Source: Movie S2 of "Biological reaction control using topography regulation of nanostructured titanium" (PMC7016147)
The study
The authors make titanium surfaces with controlled nanoscale roughness or regular line and groove patterns, as models of dental implant surfaces. They culture rat bone marrow stromal cells (BMSCs, from the femur of a 4-week-old male SD rat, within passage 3) on them and examine what the cells do.

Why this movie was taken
It is the live imaging of BMSCs on a patterned substrate: smooth titanium (0.6 nm surface roughness) carrying lines and grooves 100 nm wide, 200 nm pitch and 100 nm high. The companion Movie S1 shows a flat titanium substrate. Single panel, phase contrast, no fluorescent marker; the blue tint is not explained. Images were taken every 15 min for 72 hours; about 291 distinct frames fit this. No clock or scale bar is printed, and the groove direction in the frame is not stated.

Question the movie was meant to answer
How do BMSCs move, divide and orient on this nanogrooved titanium over the culture period, and does this change as cell density changes?

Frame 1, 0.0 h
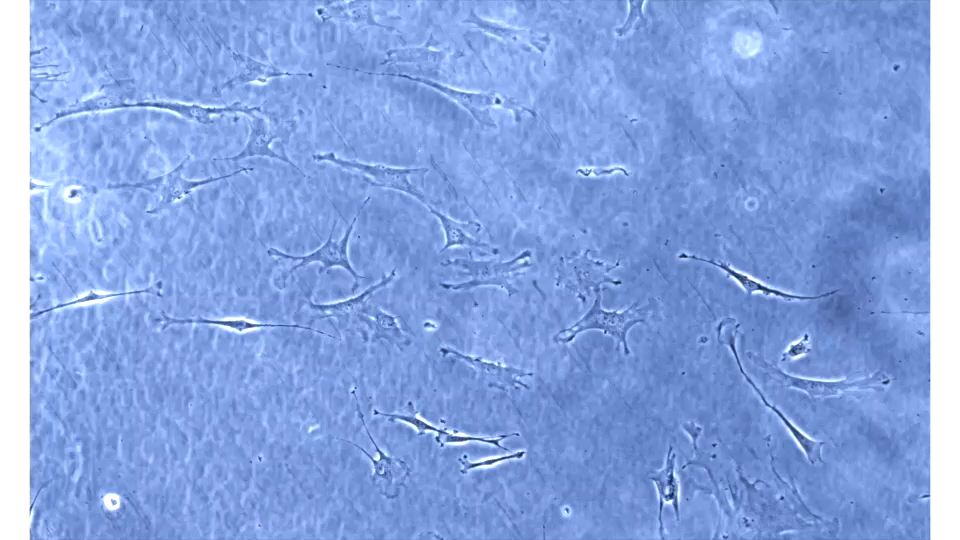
Bone marrow stromal cells are adherent, migratory progenitors that can become bone-forming cells. They grip the protein layer adsorbed on titanium through integrins, which cluster into focal adhesions and anchor contractile actin bundles. To crawl, such a cell pushes out an actin-driven lamellipodium, pulls on new adhesions and releases its tail; to divide, it rounds up and respreads. On other nanogrooved surfaces, ridges confine adhesions and favour their growth along the ridge, so cells elongate and travel along it (contact guidance). The movie tests whether grooves 100 nm wide do this here, and whether crowding, which adds cell–cell contacts, changes it.

At the start the culture is sparse, attached and already spread, with bare titanium between most cells. Many cells are drawn into slim bipolar spindles, and a good share lie within a shallow angle of one another, but stellate cells and steeply angled ones are mixed in, so alignment is partial. One cell in the close-up carries a broad fan at one end of a long, thin process, probably a lamellipodium exploring the surface. The few compact, bright cells could be dividing, weakly attached or dying. The grooves are too fine to resolve here, so the faint oblique streaks cannot be taken as their direction.

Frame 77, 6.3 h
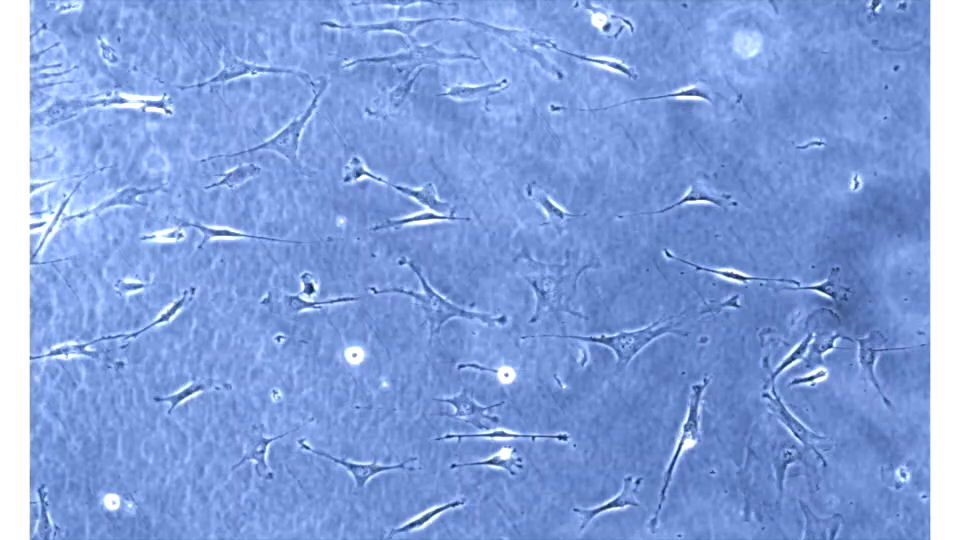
The stromal cells are cycling while they crawl, and these divisions are adding small daughter cells to the sparse culture. The long spindle at right stays spread for about three hours, then its body rounds while a thin process stays stretched along its old axis. An hour later two short daughters lie apart on nearly that same line, and by now they have respread into slim cells, nearly tip to tip. A neighbour above divides similarly, and a spindle at left rounds earlier into two daughters that respread at steeper angles. In other cells, retraction fibres left by the rounding mother help orient the spindle and guide respreading; here they may pass on the mother's direction, with or without help from the grooves.

Many spindles share a shallow orientation, but steep and stellate cells persist. Two newly rounded cells are probably in mitosis; the bright one at lower left has stayed round and still throughout, too long for a normal mitosis, so it is probably dead or unspread.

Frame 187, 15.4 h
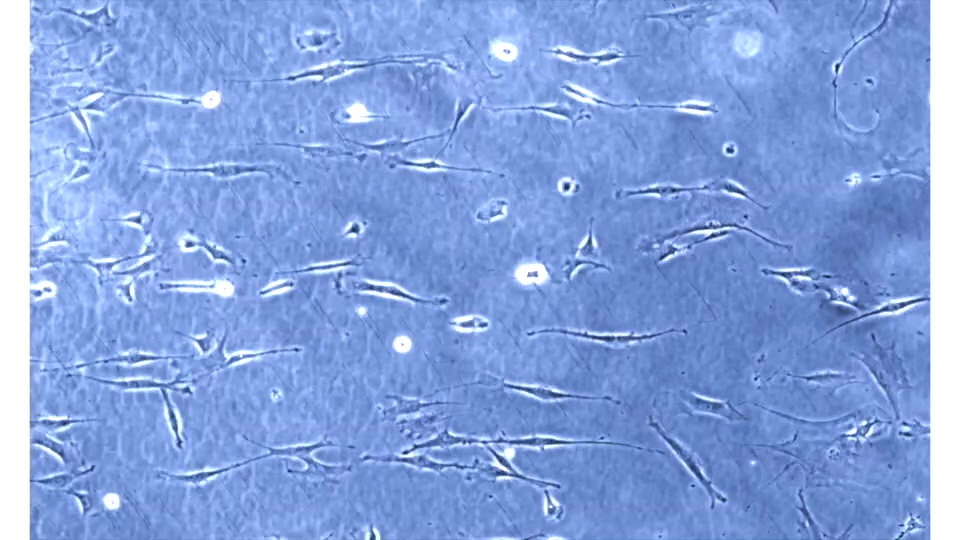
The stromal cells are settling onto one shared axis while a larger wave of division passes through the culture. Spread, multipolar cells become fewer and slim bipolar spindles now dominate, most within a shallow angle of one another. They share this axis across bare titanium, often without touching, so a substrate cue is more likely than crowding; grooves that stabilise adhesions along the ridges would do this, though their direction is unstated.

Rounded cells become more numerous from about 12 h. The two suspected mitoses at 6.3 h were no longer round at their sites 1.5 h later, as expected for division, whereas the lower-left cell still has not moved. Some of the small round cells now may be dying instead.

The steep spindle at lower right, which had carried bright round bodies on its side, rounds at its lower end by 7.8 h, leaving the bodies on its old line. Only the lower cell divides: it is elongated at 8.3 h and two short daughters lie obliquely apart by 8.6 h. One, still touching a bright body that is probably dead or loosely attached, respreads by 10 h along a different diagonal and keeps it to 15.4 h, so neither the mother's axis nor the common one fully dictates respreading.

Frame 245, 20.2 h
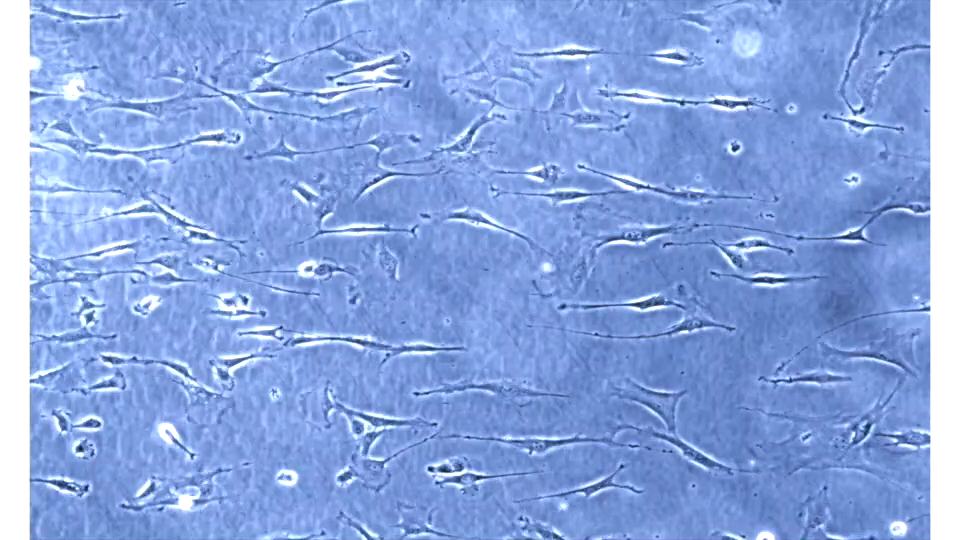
The stromal cells keep dividing along the shared axis, and the wave of rounding seen at 15.4 h has largely resolved into spread cells. Most bright round cells had gone from their sites by 16–17 h, favouring mitosis over death, though new ones keep appearing.

One long spindle at upper left shows the cycle clearly. Its body thickens at 17.8 h while thin processes still run along the axis; it is round at 18.6 h, and two daughters lie nearly end to end by 19.4 h. By 20.2 h they have respread, one still stellate, so polarity is rebuilt after division rather than inherited complete.

Spread cells can also turn without dividing. The diagonal spindle at lower right swings from about 45° to under 30° off the common axis, and the steep one at lower left from about 70° to near 45°, probably by remaking adhesions. The steep cell then draws its body into a bright ball at one end by 20.2 h with a thin tail still on its line, so it is probably entering mitosis before reaching the axis. Cells on the left now touch more often, so neighbours may add to substrate guidance there.

The bright round cell at lower left has shifted beside spread neighbours, perhaps carried by them, so it is no longer immobile.

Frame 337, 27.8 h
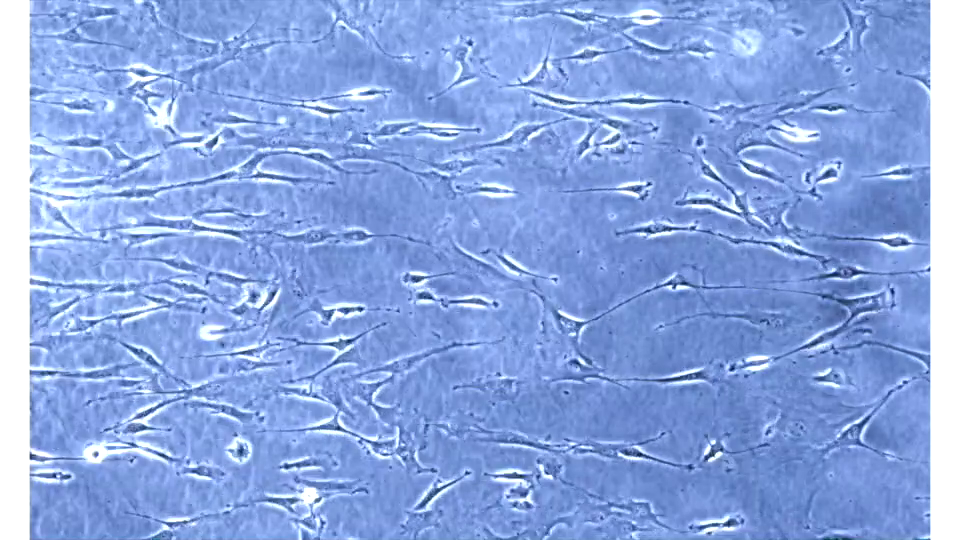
The stromal cells have filled in through repeated division and now touch along much of their length on the left, where they line up more closely than before. On a scale from 0 for random to 1 for parallel, order rises from about 0.75 to 0.83 at upper left between 20.2 and 27.8 h and from 0.66 to 0.72 at lower left, while the sparser right stays near 0.7. Crowding at this density therefore does not erase guidance and may reinforce it. Rounded cells recur at 21–23 h, and most have left their sites by 24 h. Two rounded side by side at 25.2 h are followed by short, slim cells there, probably daughters.

The right keeps its bias but not everywhere. Around one patch of bare titanium, cells aligned at 20.2 h give way by 27.8 h to stellate, oblique cells linked by thin, bent processes, while spindles above and below still hold the axis. Tension through these contacts may override groove-guided adhesion locally, so the shared axis is a bias rather than a locked state.

The bright round body at lower left advances steadily along the axis beside spread cells while surface debris stays put, strengthening the idea that migrating neighbours carry it.

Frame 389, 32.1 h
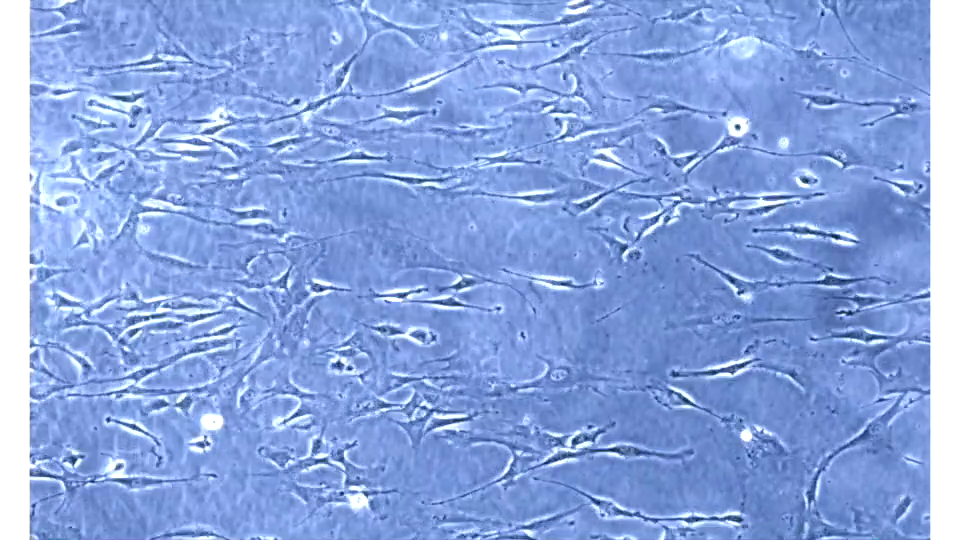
The stromal cells on the right are regaining the shared axis locally as the oblique, contact-linked network of 27.8 h comes apart, partly through division. One aligned spindle there is round at 29.2 h; by 30.0 h two compact daughters lie along its old line, and by 31.4 h both are slim again, close to the axis. Nearby rounding is also followed by short, axis-directed cells. Rounding releases most adhesions and many contacts, so respreading probably lets the daughters read the grooves afresh, though retained processes could also pass on the mother's direction. One flat cell keeps this axis throughout, while diagonal cells persist above.

On the left, from about 29 h, cells converge on a broad, spread cluster and the files beside it splay obliquely, although that half as a whole stays well aligned. This qualifies my earlier view that crowding preserves guidance: contacts can also pull cells off axis, probably through local tension.

A large cell, rounded at 30.7 h with thin fibres still attached, divides. It is drawn out and two-lobed at 31.1 h, and its two ragged, ruffling daughters have separated by 31.8 h, lying across the common axis. By 32.1 h the upper one has stretched into a slim, curved cell whose tip meets a neighbouring spindle.

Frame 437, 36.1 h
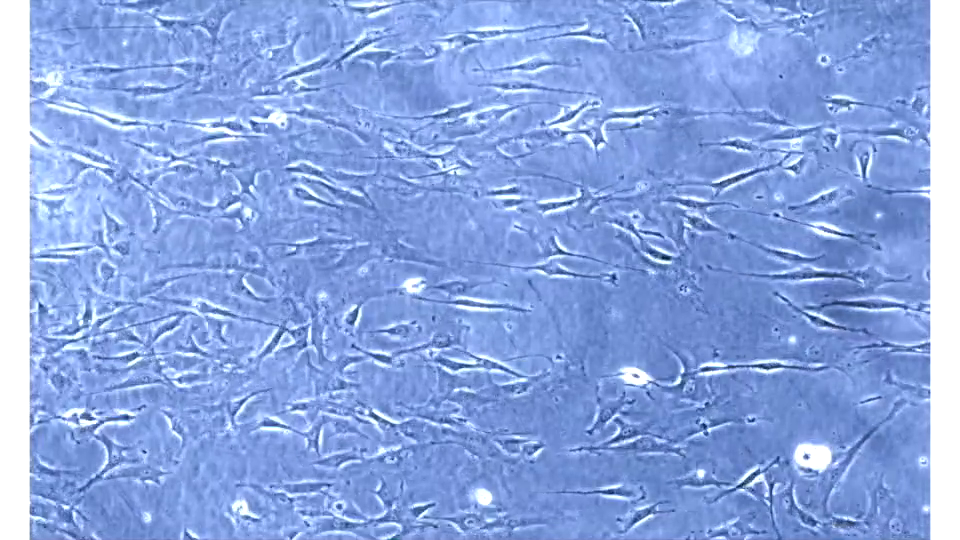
The stromal cells go on dividing along the shared axis on the sparser right, where mother and common axis coincide and so cannot be told apart as cues. The spindle whose tip meets the curved daughter of 32.1 h rounds by 33.1 h, keeping only a short, thin process toward it. The round body stretches along the axis by 33.6 h and is constricted between two lobes by 33.9 h; by 34.1 h two slim daughters lie end to end, and they remain so to 36.1 h. The curved neighbour lies against the farther daughter, and by 34.8 h the whole group runs nearly straight along the axis. Remodelled adhesions on the grooves probably straightened it, but pushing or pulling by the new daughters would do the same.

The axial flat cell I described earlier loses its long processes and ruffles, so guidance does not hold every cell.

On the left, cells around the contact cluster remain short and variously angled, and order at lower left falls from about 0.74 to 0.59, while the files above stay aligned; local contacts probably still compete with the grooves. Newly rounded cells suggest that division continues.

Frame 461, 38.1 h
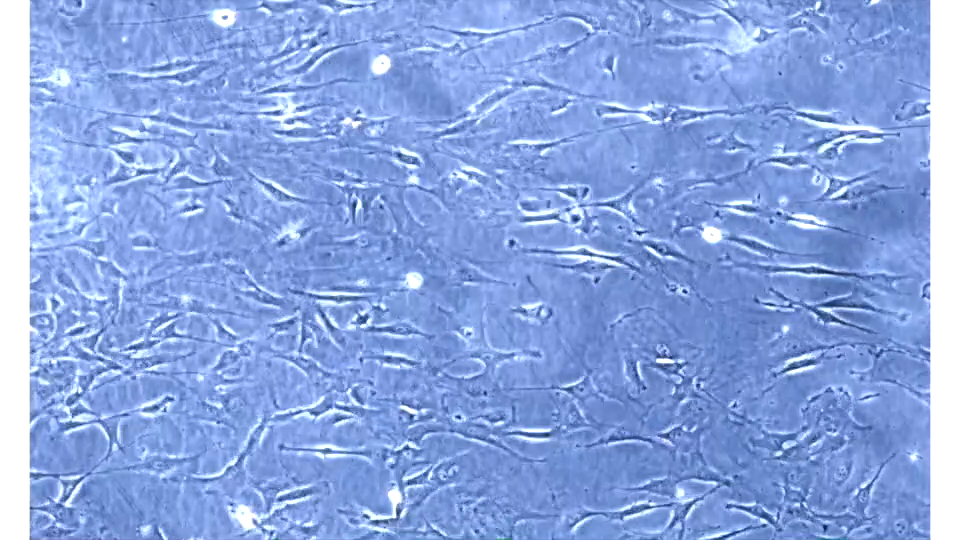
The stromal cells are dividing quickly, but several daughters respread as broad or steeply angled cells, so mitosis here does not by itself restore the shared axis. A large round cell at lower right becomes two-lobed at 36.4 h and is replaced by flat, ragged-edged cells by 36.7 h. These are still attached at 38.1 h, which suggests cytokinesis followed by ruffling lamellipodial spreading rather than death. Near the centre, two other rounded cells give way to short, slim, steep cells.

The tip-to-tip pair on the right, probably the daughters I followed at 36.1 h, comes apart. The near partner shortens and becomes stellate among cells spreading from a neighbour that had rounded; the far one stays slim but tilts. Starting life on the axis therefore does not secure it, and new contacts can probably undo it. Spindles just above hold the axis throughout, so the substrate bias persists.

One round cell near the centre stays round from 36.7 to 38.1 h; delayed mitosis or loss of attachment are both possible.

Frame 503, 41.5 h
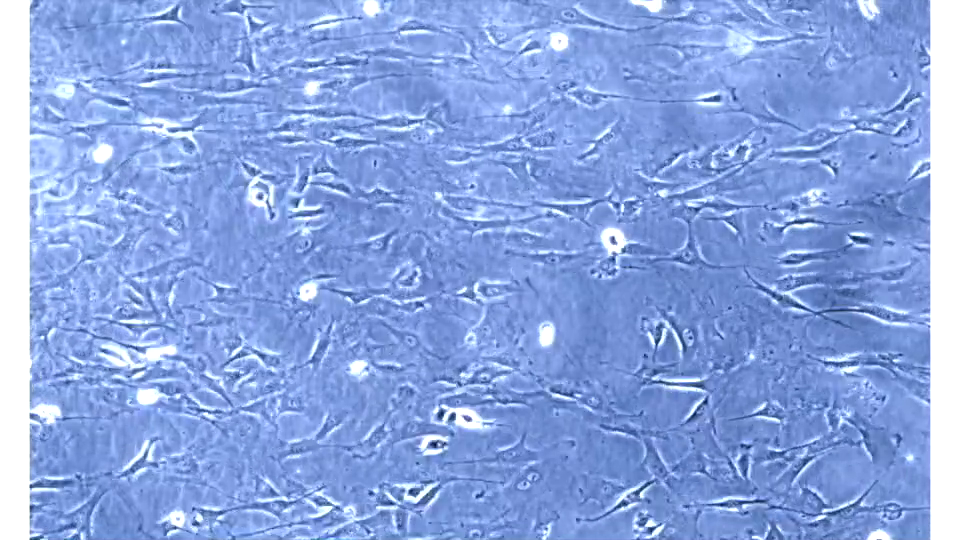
The stromal cells are entering another wave of division, with roughly half as many again to twice as many bright rounded cells by 41.5 h as at 38.1 h. At lower right, a round cell at 39.2 h is double at 39.8 h and no longer bright by 40.4 h, a fast passage that fits cytokinesis and respreading.

Divisions on the left show how differently daughters can settle. In the crowded cluster, a two-lobed cell at 40.4 h is followed by short, steep cells that stay off axis to 41.5 h, probably held there by neighbours. Higher up, a cell round at 41.0 h stretches obliquely and is replaced by 41.5 h by a slim cell along the shared axis with a shorter one beside it. The longer cell's alignment looks less like a copy of division geometry and more like renewed groove guidance.

The upper files stay aligned. The persistent round cell near the centre loses its brightness after about 39 h but does not spread or yield daughters: a rounded, dark-centred body remains at its site to 41.5 h. Round for about five hours, it is more likely dying or poorly attached than in mitosis.

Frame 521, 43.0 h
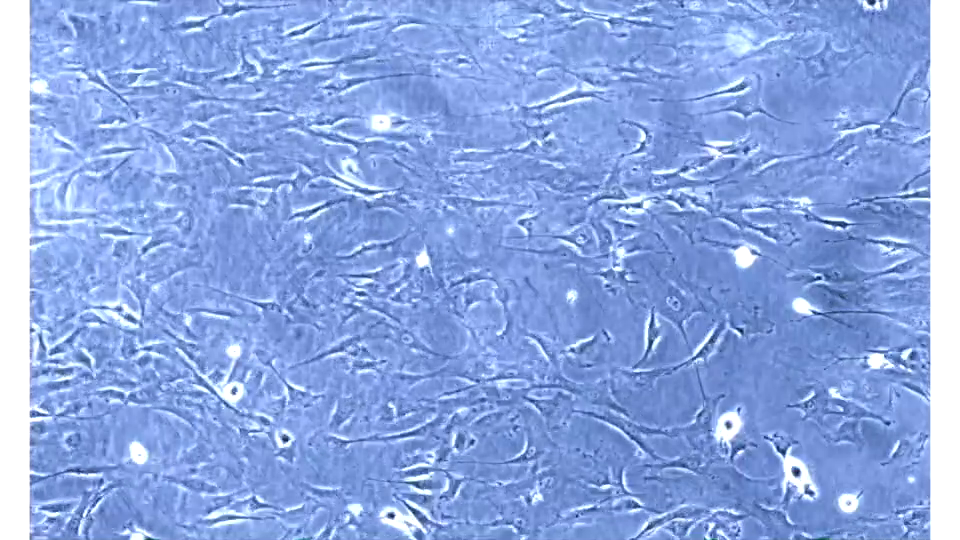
The stromal cells keep dividing at their highest rate so far, with new cells rounding as others respread rather than in one clean wave. Most cells rounded at 41.5 h have left their sites by 42.3 h, a fast turnover that fits mitosis, yet between six and thirteen bright rounded cells are present in every frame. Beside the right-hand files, a cell is round at 41.8 h and two-lobed at 42.0 h, then is replaced at 42.3 h by slim, spread cells, so daughters can probably regrip titanium within about 15 min.

The diagonal spindle next to them stays spread until 42.8 h; by 43.0 h its body appears to have rounded with a long process still attached, probably entering mitosis and keeping a possible direction cue. At lower right, two large cells also round up, one with ragged processes, and bare titanium widens around them as spread neighbours thin out; mitosis is likely, but detachment is possible.

Guidance is now very uneven. The upper files hold the shared axis with order near 0.7, whereas the mix of broad, rounding and contact-linked cells at lower right has dropped to about 0.3, from above 0.6 at 38.1 h. An axial slim pair at centre-right gives way to an oblique spindle touching neighbours, probably under contact tension. At lower left, cells still run obliquely.

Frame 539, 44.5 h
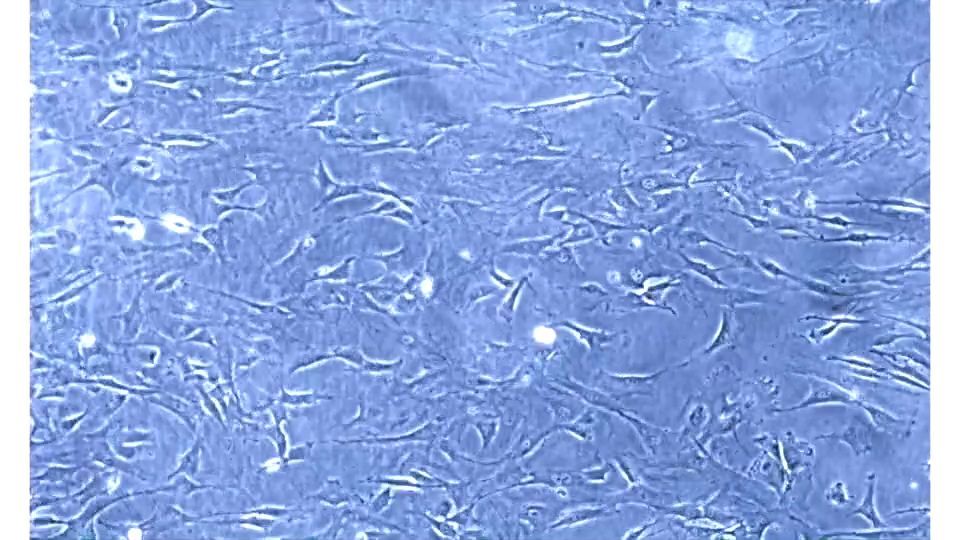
The stromal cells are completing the division wave at lower right, and the two large cells I had left open between mitosis and detachment have probably both divided. The upper one elongates at 43.5 h and by 44.0 h is flat with ruffled edges; its neighbour is two-lobed at 43.8 h and follows by 44.3 h. By 44.5 h ragged cells are spreading in several directions over the titanium around both sites. Early respreading there probably relies on broad lamellipodia, before adhesions mature enough to select an axis.

Other daughters polarise sooner. Beside the right-hand files, one rounded cell gives way within 15 min to slim cells, which lie side by side along the shared axis by 43.5 h. The diagonal spindle's rounded body does not: its short daughters appear at 43.8–44.0 h, and at 44.5 h one is near-axial and one oblique, so its old direction is not copied faithfully.

Bright rounded cells are now fewer overall, though new ones at left and centre show that division continues.

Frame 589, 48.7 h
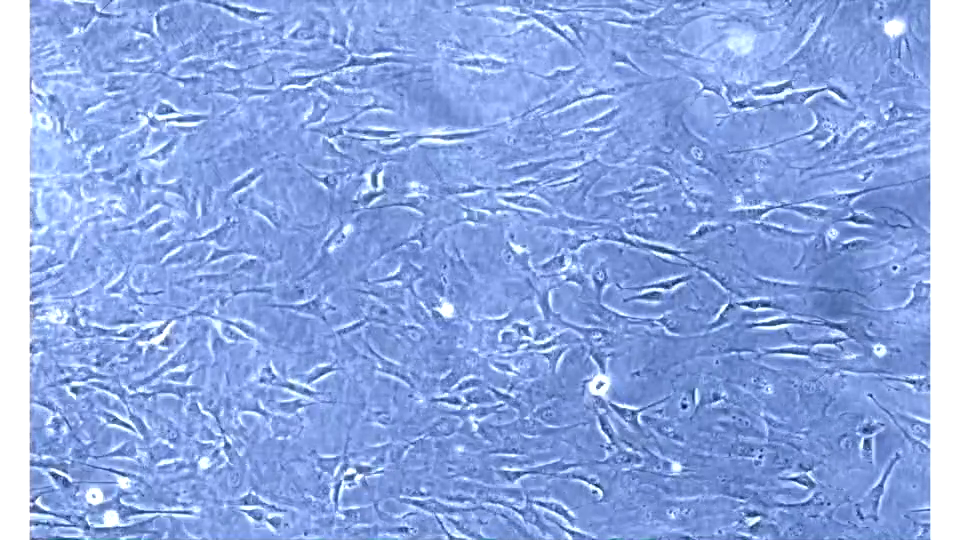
The stromal cells pass through another dense burst of division, with bright rounding peaking around 46–46.6 h and falling by 48 h. In the centre, one cell is round at 46.6 h with long processes still lying near the shared axis. By 47.3 h ragged, ruffling cells, probably its daughters, occupy the site, and by 48.0 h short, slim cells there lie close to that axis. Retained processes and grooves could both contribute. Beside them, a cell round from 45.9 to 46.6 h gives way to short, oblique cells, so outcomes remain mixed.

At left, the burst leaves many short cells leaning together at an oblique angle, unlike the upper and right-hand files. Neighbours now probably align one another locally, competing with groove guidance, whereas a slim pair at centre-right stays parallel and near-axial from 46.6 h.

The ragged cells at lower right have flattened, partly filling the bare titanium. A small bright body near the centre persists throughout and drifts only slightly, so it is more likely dying or poorly attached than mitotic.

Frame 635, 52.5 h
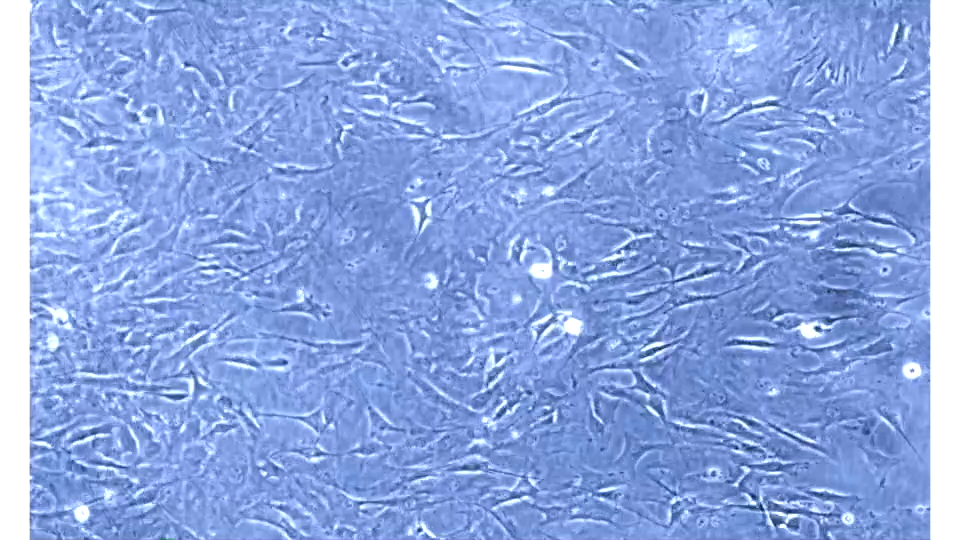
The stromal cells are still dividing, and as they fill the titanium on the right the daughters sort into small parallel groups rather than one common direction. At lower right, three neighbours are round at 49.3 h. By 49.9 h all three have lost their round form, leaving a ragged cell and short, spread ones, a fast turnover that fits mitosis. By 51.2–52.5 h the slim cells there form an oblique file. Beside the right-hand files, a cell round at 50.6 h gives way by 51.2 h to short, slim cells stacked side by side, near-axial through 51.8 h.

Around the near-axial pair I followed earlier, more slim cells pack in parallel but tilt opposite to the lower-right file. The grooves probably still bias elongation, while contact between neighbours sets each group's exact angle.

The upper-left files now hold many short, variously angled cells, so their earlier order was not secure. The small bright body near the centre still persists, consistent with a dying or poorly attached cell.

